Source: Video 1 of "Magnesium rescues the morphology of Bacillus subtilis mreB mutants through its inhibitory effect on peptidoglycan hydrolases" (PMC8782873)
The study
The authors compare wild-type B. subtilis, a rod-shaped Gram-positive bacterium, with a null mutant lacking MreB, an actin-like protein involved in building the peptidoglycan wall. They study wall structure, chemistry, synthesis and degradation, with and without added magnesium.

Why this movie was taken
It is a pulse-chase of wall material in live ΔmreB cells in LB without added magnesium. Exponentially growing cells were stained for 20 min with 1 mM TDL (TAMRA D-lysine), a fluorescent D-amino acid built into peptidoglycan by transpeptidases, then rinsed and grown without dye in a microfluidics device. Left: phase contrast, showing cell shape. Right: TDL epifluorescence of the same field (bright = labelled wall); the signal depends on insertion of new unlabelled wall and on enzymes that remove the label. Images every 5 min, 12 frames; the first is 0 min after rinsing. Scale bars 2 µm. A separate movie shows wild-type cells.

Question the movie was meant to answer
How do cell shape and the distribution of labelled wall change over time in cells without MreB, and is any change in label the same all over the cell?

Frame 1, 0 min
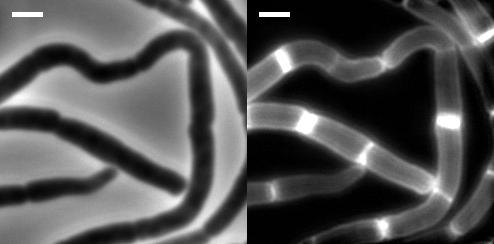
These B. subtilis cells are enclosed by a peptidoglycan wall that bears turgor. They grow by inserting new strands while hydrolases cut old ones, and they divide by building a cross-wall that is later split into two poles. In normal rods, MreB and its paralogues Mbl and MreBH help guide sidewall synthesis around the circumference, while FtsZ directs the septum. Here MreB is missing, and there is no added magnesium, which in other work rescues growth and shape in this mutant. The chase asks where the TDL-marked wall persists and where growth dilutes it or enzymes remove it.

At the start, the cells are still elongated and intact, but they form bent, unseparated chains of uneven width, and one chain end tapers into a narrow, hooked tip. Phase contrast shows only shallow notches between many neighbours, whereas TDL reveals the cross-walls dividing them. Label is strongest at these septa, probably because division machinery was building many of them during the pulse; dimmer junctions may be older. Sidewalls carry fainter, fairly even TDL, so elongation synthesis continued without MreB, perhaps supported by its paralogues. Sidewall label differs between chains, suggesting unequal incorporation or trimming. One frame cannot yet show turnover.

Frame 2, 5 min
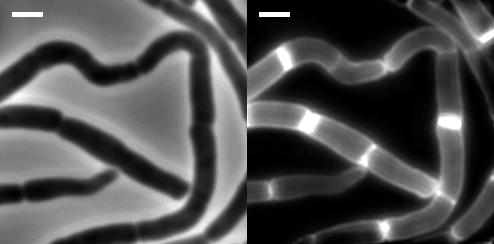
The cells keep growing in dye-free medium, but five minutes is too short for much wall turnover to show. In the wavy chain the crest rises and the neighbouring downward bend deepens by about 0.15 µm each. These opposite movements already suggest that joined cells lengthen between stretches that cannot slide freely. In the hooked chain the terminal cell is slightly longer between its cross-wall and its tip, as expected when turgor stretches a wall that is being cut and refilled.

Several junctions now show as sharper notches or pale lines in phase contrast, consistent with cross-walls maturing or beginning to split, although a small focus change could also reveal them. No cells have separated. TDL remains in compact septal bands with no clear widening or splitting. Sidewall label falls only about 5% in straight cells and perhaps 15% in the already faint hooked cell. Clearing of residual dye or a small focus shift could explain that much, so turnover cannot yet be distinguished.

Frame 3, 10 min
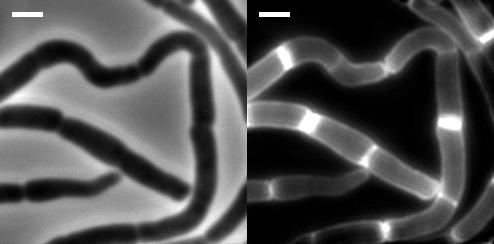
The cells continue to elongate slowly without MreB, so wall insertion and the cutting that lets the wall expand are both still working. The hooked terminal cell gives the clearest evidence: its tip has advanced roughly 0.2 µm while the labelled cross-wall at its other end has stayed in place. In the upright chain, the bright septum has shifted slightly along the chain axis, and the cell below it bows a little further outward. Because these cells remain joined, growth of one probably pushes its neighbours and adds to the bending, although drift or flow in the device could contribute.

TDL remains concentrated in the septa, which have neither split nor clearly widened. Sidewall label is perhaps marginally fainter, notably in the hooked cell, but the difference is too small to call turnover. Such modest elongation would dilute the label only slightly. No junction has visibly progressed toward separation, so the sharper notches noted at 5 min may have partly reflected focus.

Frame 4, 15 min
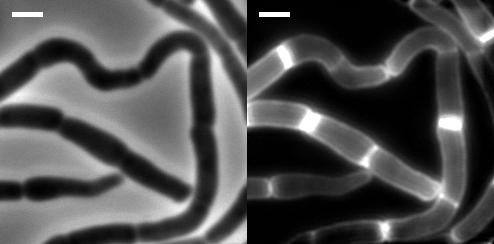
The cells keep lengthening, and the attached chain converts some of that growth into bending. In the wavy upper chain, the downward bend has deepened by another 0.15–0.2 µm while the adjoining crest has risen slightly. These opposite movements argue against simple drift and support buckling: the joined cells elongate between parts of the chain that cannot move freely. Uneven wall insertion along the two sides could also contribute. The hooked cell advances by roughly another 0.2 µm while its cross-wall stays nearly in place, so sidewall expansion appears steady without MreB.

That is only about 3% of this cell's length, yet its label is no longer even. Beside the cross-wall TDL has fallen by about a third since the chase began, whereas it has fallen by about a fifth toward the tip and a tenth to a seventh in straight neighbouring cells. The same stretch is about 0.1 µm wider than at the start, which is too little to account for the loss by stretching alone, so local replacement or trimming of wall may be starting there. The septa keep their bright, compact label and none has split.

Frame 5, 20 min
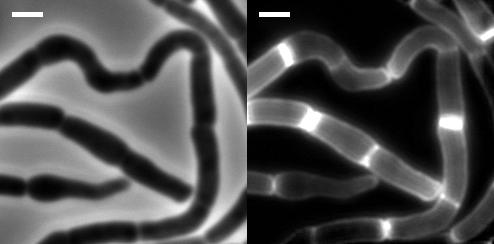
Two cells in separate chains are now losing control of their width. Next to its cross-wall the hooked terminal cell has swollen by roughly 0.2 µm, while the stretch toward the tip stays narrow, leaving a clearer waist. In the wavy chain, the crest cell widens by about 0.1 µm beside the bright septum. Turgor presses on the whole wall, so a local bulge suggests that this region yields more or expands faster, probably because insertion and hydrolysis are less evenly organised without MreB. In other work, magnesium suppresses such swelling, perhaps by restraining hydrolases: LytE, for example, is inhibited by Mg2+ [PMC10653849].

The hooked cell's tip advances about 0.4 µm, but this time the cross-wall moves about 0.3 µm the same way. Most of that advance is therefore displacement, probably a push from growing cells further along the chain. The middle chain also arches slightly more, in keeping with buckling.

Label loss is now clearly local. TDL in the hooked bulge has fallen by about half since the start, against a quarter toward the same cell's tip and about a tenth to a sixth in straight neighbours; the crest has lost about a third. Uniform bleaching cannot explain such a gradient within one cell. Septal bands remain bright, compact and unsplit.

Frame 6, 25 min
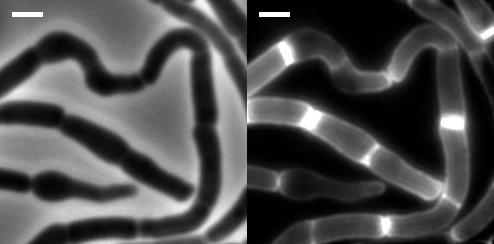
The swelling beside the hooked cell's cross-wall is now clearly progressive: the bulge widens by about another 0.15–0.25 µm and becomes rounder, while the tail toward the tip stays narrow. The cross-wall moves forward by roughly 0.3 µm and the tip by about 0.6 µm, partly sideways as the hook straightens and swings away from the middle chain. The cell itself lengthens by only 0.1–0.2 µm, so it is adding girth about as fast as length, whereas a rod would add length alone. Turgor is expanding one patch of sidewall, probably because insertion and hydrolysis there are no longer kept circumferential. Uneven growth of the hook's two sides, or release from contact, may be straightening it.

Two stretches of the wavy chain are also fuller: the crest beside its bright septum, now nearly as wide as the hooked bulge, and the bottom of its downward bend. TDL is down by roughly two-thirds in the hooked bulge and by 40–50% in these two stretches, against 15–20% in straight cells. Label loss therefore accompanies widening, by dilution, hydrolysis or both. One cell of the lower chain suddenly looks brighter inside, which a dye-free chase cannot produce, so that change comes from imaging. The septa remain bright and unsplit.

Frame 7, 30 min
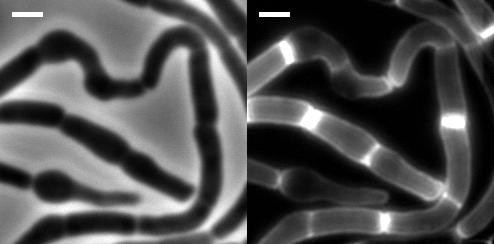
The swelling cell is now splitting into two growth regimes within one continuous wall. Beside its cross-wall the bulge becomes nearly spherical, with at least 0.1 µm more girth and a sharper shoulder, while the tail stays narrow. The tip swings about 0.5 µm sideways, away from the middle chain, while the cross-wall moves less than 0.2 µm. Most of that is rotation, and the cell lengthens only slightly. Once a patch rounds out, its larger radius raises the tension turgor places on the wall, so swelling may reinforce itself unless synthesis thickens or stiffens the patch. The cell behind has tilted, kinking the chain at the cross-wall, probably from continued growth under constraint.

The crest cell of the wavy chain has swollen just as far, to about 2 µm across, and the lower bend is now knob-like. TDL fades further in all three. The knob is only about a quarter wider than at the start yet has lost nearly 60% of its label, against about 20% in straight cells. That is more than simple stretching should give, so replacement and hydrolysis probably contribute. In the middle chain, a stretch beside a septum is also beginning to widen and dim. Septal label persists unsplit.

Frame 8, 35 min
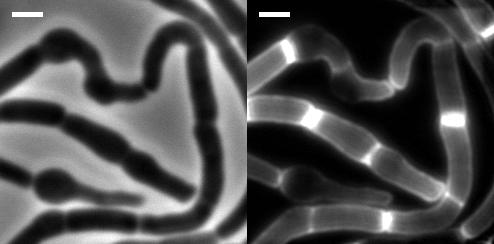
The hooked cell now grows in both directions: its cross-wall stays almost fixed while its tip advances about 0.2 µm, so this is mostly true lengthening rather than a push from behind. The bulge gains roughly another 0.1 µm in girth, and its shoulder fills out toward the still-narrow tail. Swelling therefore continues at a modest pace without runaway expansion or lysis, so new wall is probably still reinforcing the patch as turgor stretches it.

In the wavy chain, the lower bend drops about 0.2 µm and its knob fills out while both flanking crests rise, so growth is still feeding the buckling. TDL continues to fade in the bulge and knob. A similar dim, fuller patch is visible beside a labelled septum in the middle chain. Straighter sidewalls and tail retain clearer label, and the septa stay bright and unsplit, so turnover remains patchy, although dilution and enzymatic removal cannot be separated here.

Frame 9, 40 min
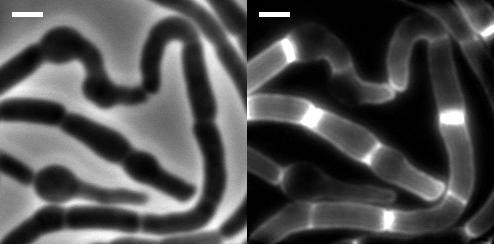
Local swelling now affects cells in three chains, so it looks like a recurring way for wall growth to go wrong without MreB. The hooked cell's bulge and the wavy chain's crest are both about 2.3–2.5 µm across after growing in parallel. In the middle chain's terminal cell, the dim patch beside the septum has rounded into a distinct bulge of about 1.9 µm, while the wall toward its free pole stays narrow and well labelled. This patch started with strong label and has lost about half, against about a quarter in the neighbouring straight cell, which makes local TDL loss more convincing. The hooked cell lengthens by about 0.2 µm, so girth and length both increase.

Label loss is also one-sided where chains bend. At the hairpin, the convex wall has lost most of its TDL while the concave wall keeps nearly all of its own, and the wavy chain's knob is likewise faintest on its convex side. The outer side of a bend must lengthen more, so insertion of unlabelled wall is probably concentrated there, adding to buckling or accommodating it; tilt or focus may exaggerate the contrast. The septa and free poles remain labelled and unsplit.

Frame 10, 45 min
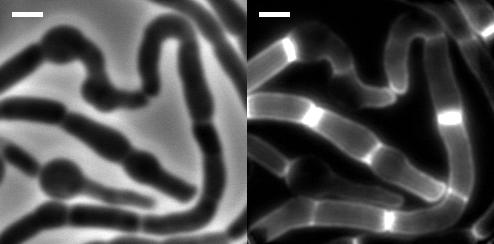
The hooked cell is now being pushed and pivoted by its own chain while it keeps swelling. Its cross-wall shifts by about 0.6 µm and its tip by nearly as much on a different heading, so the cell swings as it advances, and more of the cell behind it comes into view. Growth further back is probably driving this, with the enlarging bulge perhaps also pressing off the chain just beneath it. Allowing for that movement, the cell lengthens by about 0.2 µm and its bulge reaches roughly 2.5–2.7 µm across, now almost a sphere on a thin tail. It remains phase-dark and intact, so insertion is probably still keeping pace with turgor.

The wavy chain's knob and the middle chain's newer bulge barely widen, whereas in the upright chain the cell above the bright septum, close to its starting girth until 35 min, is now about 0.2 µm wider beside that septum. Patches therefore start at different times and swell at different rates. TDL has almost gone from the sphere, with the knob and crest keeping about a fifth to a third of their starting label. Straight cells keep about three-quarters. Septa and free poles stay labelled and unsplit, so label loss still follows local widening.

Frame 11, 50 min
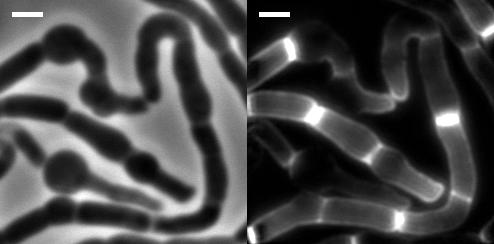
Growth is now rearranging the chains mainly by pushing them against one another. The lower chain slides about 0.6–0.7 µm toward its bend, while the labelled septa within it separate by only about 0.2 µm. Most of this push therefore comes from cells further back. It drives the bend outward, and a clear gap now lies between it and the middle chain's free pole. The hooked cell's cross-wall moves another 0.6 µm and its tip about 0.5 µm, so it keeps pivoting above the cell it touches in the lower chain, in keeping with contact helping to turn it. The cell also lengthens by roughly 0.4 µm and its sphere gains 0.1–0.3 µm in girth, so swelling continues undiminished.

In the upright chain, the cell above the bright septum swells by nearly 0.2 µm to about 1.8 µm and dims, repeating the pattern of a bulge beside a cross-wall.

At the hairpin, the convex wall is now almost unlabelled while the concave wall still shows clearly. A transverse zone partway down its near arm, away from any labelled septum, has also lost much of its TDL with little widening. New wall is probably being inserted there too, so turnover can outpace swelling. This frame is dimmer near one edge of the field, so small drops mean little. The bright septa remain unsplit.

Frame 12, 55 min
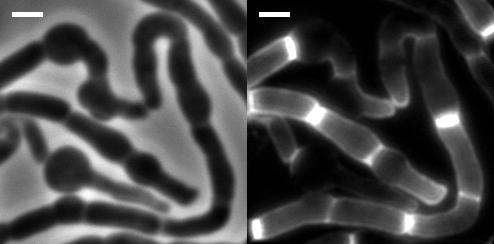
The chains keep buckling because their cells grow while joined. The lower chain slides another 0.5–0.65 µm toward its bend, with almost no change in spacing between its labelled septa. The bend moves outward by nearly 0.4 µm while the bright septum above stays put, sharpening the kink there. Beside that septum the upright chain's cell has swollen to almost 2 µm, from about 1.4 µm at the start. In the hooked cell, the cell behind swings more upright, the cross-wall moves about 0.4 µm and the tip about 0.5 µm, so the cell still pivots as it lengthens by some 0.4 µm. Its sphere gains another 0.1 µm, in step with earlier intervals, and stays intact. A paler, mottled body entering behind this chain could be damaged or merely out of focus.

After 55 min, TDL is almost gone from the sphere and has fallen by over 80% in the crest and knob and by about two-thirds in the middle bulge. Straight sidewalls have lost only about a quarter to a third, and septa dim enough to compare have lost a similar share; the brightest bands are too bright to judge. Bleaching or uniform turnover would not leave this pattern. Probably, localized insertion and hydrolysis replace some sidewall patches, which turgor inflates, while septa, poles and rod-like walls turn over slowly. Attributing this to MreB needs the wild-type movie.

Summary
The *B. subtilis* wall holds turgor while cells insert new peptidoglycan and hydrolases cut old strands. Without MreB, and without added magnesium, these cells kept growing for 55 min, but poorly controlled their width. At 0 min they formed bent chains with bright TDL septa and fainter sidewalls. From the first 5 min, elongation of the joined cells deepened their bends. By 15–20 min the hooked cell and the wavy chain's crest cell were swelling beside cross-walls and losing label there; the two grew in parallel to almost 3 µm across by 55 min, with no sign of slowing. The wavy chain's lower bend became a knob by 30 min, the middle chain's terminal cell bulged clearly by 40 min, and the upright chain's cell swelled from about 45 min. TDL faded most in the strongest bulges but persisted in septa, poles and straighter sidewalls. Probably, insertion and hydrolysis became concentrated in patches that turgor inflated. None of the prominent labelled septa visibly split, and no followed bulge burst.

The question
The movie answers this clearly for shape and pattern, but only partly for cause. Cells changed from bent, uneven rods into chains with local bulges, and label loss was not uniform. By 55 min TDL had fallen by over 95% in the hooked sphere, over 80% in the crest and knob and about two-thirds in the middle bulge, against about a quarter to a third in straight sidewalls. Septa dim enough to compare lost about as much as straight sidewalls; the brightest were too bright to judge. The hooked cell's tail also looks very faint at 55 min, perhaps partly from defocus. TDL alone cannot separate dilution from enzymatic removal, but the knob lost far more label than its modest widening should dilute. In the companion wild-type movie cells stay slender without bulges, and sidewalls fade fairly evenly along each cell while poles and division sites stay labelled longest. That supports a link to MreB.

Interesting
Bulges begin beside a cross-wall, often on one side only. In the wavy chain, the cell on one side of the bright septum swells and fades while its neighbour stays rod-shaped and labelled. Young poles or cell-specific enzyme activity might favour patches. The pattern is fairly clear, the cause uncertain; track septum age and pulse a second D-amino acid dye.

At the hairpin, the convex wall loses most of its TDL while the concave wall keeps it, and a transverse zone of one arm fades with little widening. Turnover can therefore be strong without a bulge, and one-sided insertion may help bend chains. Overlap, tilt or focus could exaggerate this. Confidence is moderate; use three-dimensional imaging.

In the hooked and middle cells, dimming and widening begin almost together, so this movie cannot say whether turnover weakens wall before it swells. Faster imaging, with and without magnesium or in *lytE* or *cwlO* mutants, could tell; LytE is inhibited by Mg2+ [PMC10653849].

The hooked cell's sphere keeps gaining girth steadily, about 0.1–0.2 µm every 5 min, without bursting. New wall is probably reinforcing it. Measure wall thickness by cryo-electron tomography and test the response to osmotic shocks.

